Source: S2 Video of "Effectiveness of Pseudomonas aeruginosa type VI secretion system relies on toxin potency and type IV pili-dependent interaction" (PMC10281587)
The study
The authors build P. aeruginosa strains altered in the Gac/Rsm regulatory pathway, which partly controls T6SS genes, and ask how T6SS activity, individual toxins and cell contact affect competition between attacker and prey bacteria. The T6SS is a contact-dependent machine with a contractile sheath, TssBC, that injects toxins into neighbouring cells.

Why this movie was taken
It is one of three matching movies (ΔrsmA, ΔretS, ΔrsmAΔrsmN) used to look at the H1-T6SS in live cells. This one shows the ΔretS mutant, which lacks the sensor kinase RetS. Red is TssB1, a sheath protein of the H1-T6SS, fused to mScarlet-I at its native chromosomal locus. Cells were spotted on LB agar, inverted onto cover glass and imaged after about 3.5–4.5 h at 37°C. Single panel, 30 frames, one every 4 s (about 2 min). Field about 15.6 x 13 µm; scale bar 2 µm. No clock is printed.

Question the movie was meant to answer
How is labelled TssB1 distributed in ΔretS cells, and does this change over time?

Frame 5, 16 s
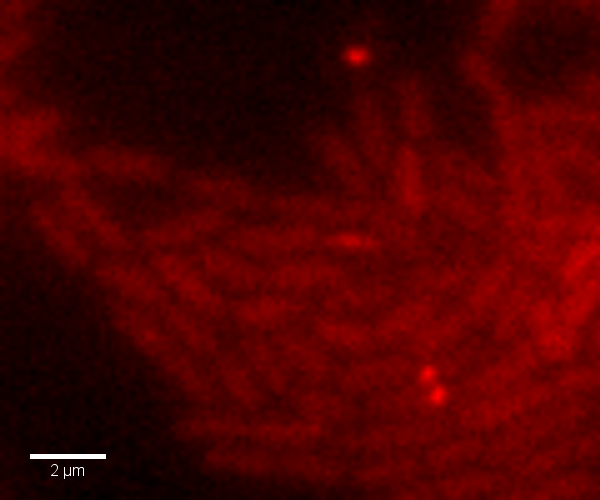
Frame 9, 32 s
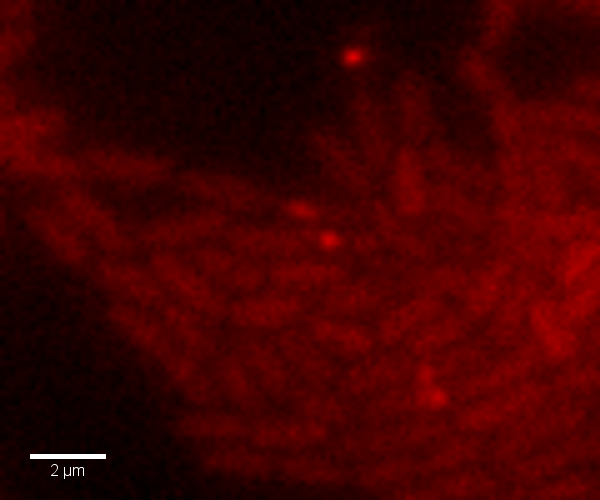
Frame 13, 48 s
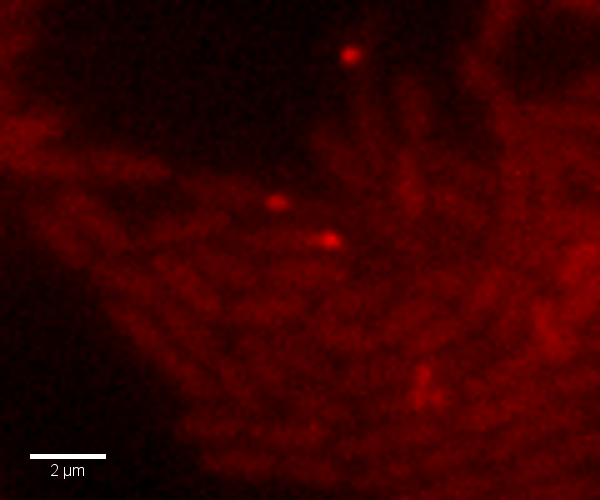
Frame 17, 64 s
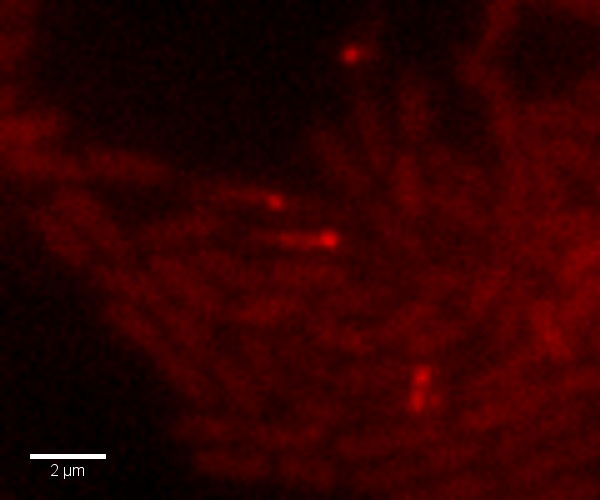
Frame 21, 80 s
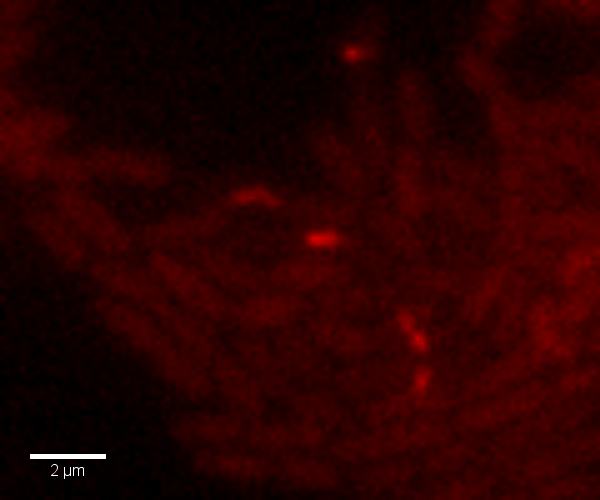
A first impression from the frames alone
In both pairs a sheath starts across the shared pole with a similar delay, from directly opposite the first cell's structure. Seen: the first central cell has a pole focus by 28-32 s and the abutting rod's tail appears at 48 s. In the other pair the collapse is at 40-44 s and the next rod's tail appears at 60-64 s. Both tails grow away from the contact. After collapse the central structure is two lobes facing each other across the boundary. Known: duelling between P. aeruginosa sister cells is described. Inference: the repeat suggests aimed responses with a lag of about 16-20 s, perhaps the time to assemble a new membrane complex and baseplate. The sample is two, and the central focus kept brightening to 44 s, so its real firing time, and hence the lag, is uncertain.

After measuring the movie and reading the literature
Touching bacteria build weapons in turn across contact
In 2 of 2 chosen pairs of touching bacteria, one cell's weapon collapses at the shared tip and about 20 seconds later the neighbour starts its own from across the contact, which looks like the known "duelling" of this species; only 2 of 6 such handovers timed had that delay, and what triggers the reply was not tested.

The tests that would show cause cannot be run here: there is no envelope label, no H2-T6SS label and no strain lacking the sensing pathway. The test that could be run, whether the delay repeats, came out against a fixed delay.

The observation itself is real in 2 of 2 named pairs. In the central pair the right-hand cell's sheath collapses toward its left pole into frame 8 (28 s), and the abutting left-hand cell starts a sheath at frame 13 (48 s), growing away from the contact. In the upper pair the collapse is into frame 12 (44 s) and the reply starts at frame 17 (64 s). Both gaps are 20 s, give or take about 4 s. The upper pair later shows a structure back in the right cell from frame 28.

Whose sheath is it? In 4 of 4 boxes the left cells' diffuse TssB1 falls by about 40% over the movie, in the lowest 1% of random boxes, with the far boxes dropping as the tail appears. Right-cell pools also fall as the first structures form, but 0 of 4 are unusual in the same test. A gap between rods supports two cells. Ownership is therefore well supported for the reply and inferred for the first structure.

The interpretation is partly supported. Seven of nine hand-picked sites have a close neighbour (P about 0.001, post hoc), yet the two named pairs alone give P 0.11. Equal lags arise by chance in 5% of cases, agreement within a frame in 13%. Of six timed handovers only two are 16-24 s; the others are about 32 s, about 8 s (uncertain), zero or less, and about 32-36 s in S3. The central focus also brightens after collapse, so the true firing time is uncertain. S3 shows similar succession; S1 cannot be judged.

What triggers the reply is untested. H2-T6SS is very active in ΔretS and a documented trigger, and H1-triggered events were about 1% in one mixed-strain test.

The source paper arrowheads several of these structures in Fig 1F and cites retaliation at the contact; I found no order or lag. Duelling in ΔretS (PMC11323562) and a 13.2 s response to a puncture (PMC11881912) are published. The 2012 and 2013 originals could not be read. This is a known phenomenon, seen clearly, with nothing firm left as new.

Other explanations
1. Unlabelled H2-T6SS hits, not the seen H1 collapse, trigger the replies. For: H2 is active in about 70% of ΔretS cells, H1 assembly follows neighbouring H2 contraction, and H1-triggered events were about 1%. Against: alternation at one contact with a return, which H2 could also produce. About 0.4; still duelling in the published sense.
2. Independent firing by chance. For: n=2; placement of these two pairs alone P 0.11; lag match P 0.05-0.13; lags elsewhere scattered. Against: 7 of 9 sites clustered, P about 0.001, post hoc. About 0.08.
3. Both structures in one cell. For: lobes 0.31 µm apart; no envelope label; right-cell boxes not unusual in the late/early test. Against: gap at x about 318-322 between rods; left pool falls only when the left tail forms. Fig 1F brightfield is too coarse to decide. About 0.05.
4. Focus, bleaching or display artefact. Against: smooth bleaching, flat control boxes, drift 0.5 px or less. About 0.02.

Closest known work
PMC11323562 (opened), nearest: H1 duelling in ΔretS monoculture, started by H2-T6SS. Same: strain type, labelled TssB1, correlated assembly in neighbours. Differs: it tests the trigger; no collapse-to-assembly lag in the parts read.
PMC11881912 (opened): ΔretS ΔfliC tssB1-mNeonGreen, response 13.2 +/- 1.5 s to a tip puncture, assembly time 9 +/- 3 s, 1-7 repeats. Differs: trigger is a tip, not a cell.
PMC6657622 (opened): TssK baseplate assembly at contacts needs TagQ-TagR.
PMC7589516 (opened): models tit-for-tat firing.
PMC3557511 and PMC3616380 (original papers): not in the open collection; they may already give such lags.
PMC13713981: seen in search only.
Left as new: only the lag values for a few handovers in this movie, too few to be a finding.

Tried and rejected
Constant lag: tested on return volleys, the lower cluster and one S3 pair; rejected (2 of 6). Late/early pool test on right cells: not unusual in 4 of 4 boxes. Upper-right pool also rises from 0.86 to 1.16 at frame 19, unexplained and untested. First straight line for the upper pair missed the cell axis and was replaced by a bent path; a table script crashed and was redone. The rise in the central right cell at frames 20-22 may be bleed from the lobes and is not counted as a sure return.

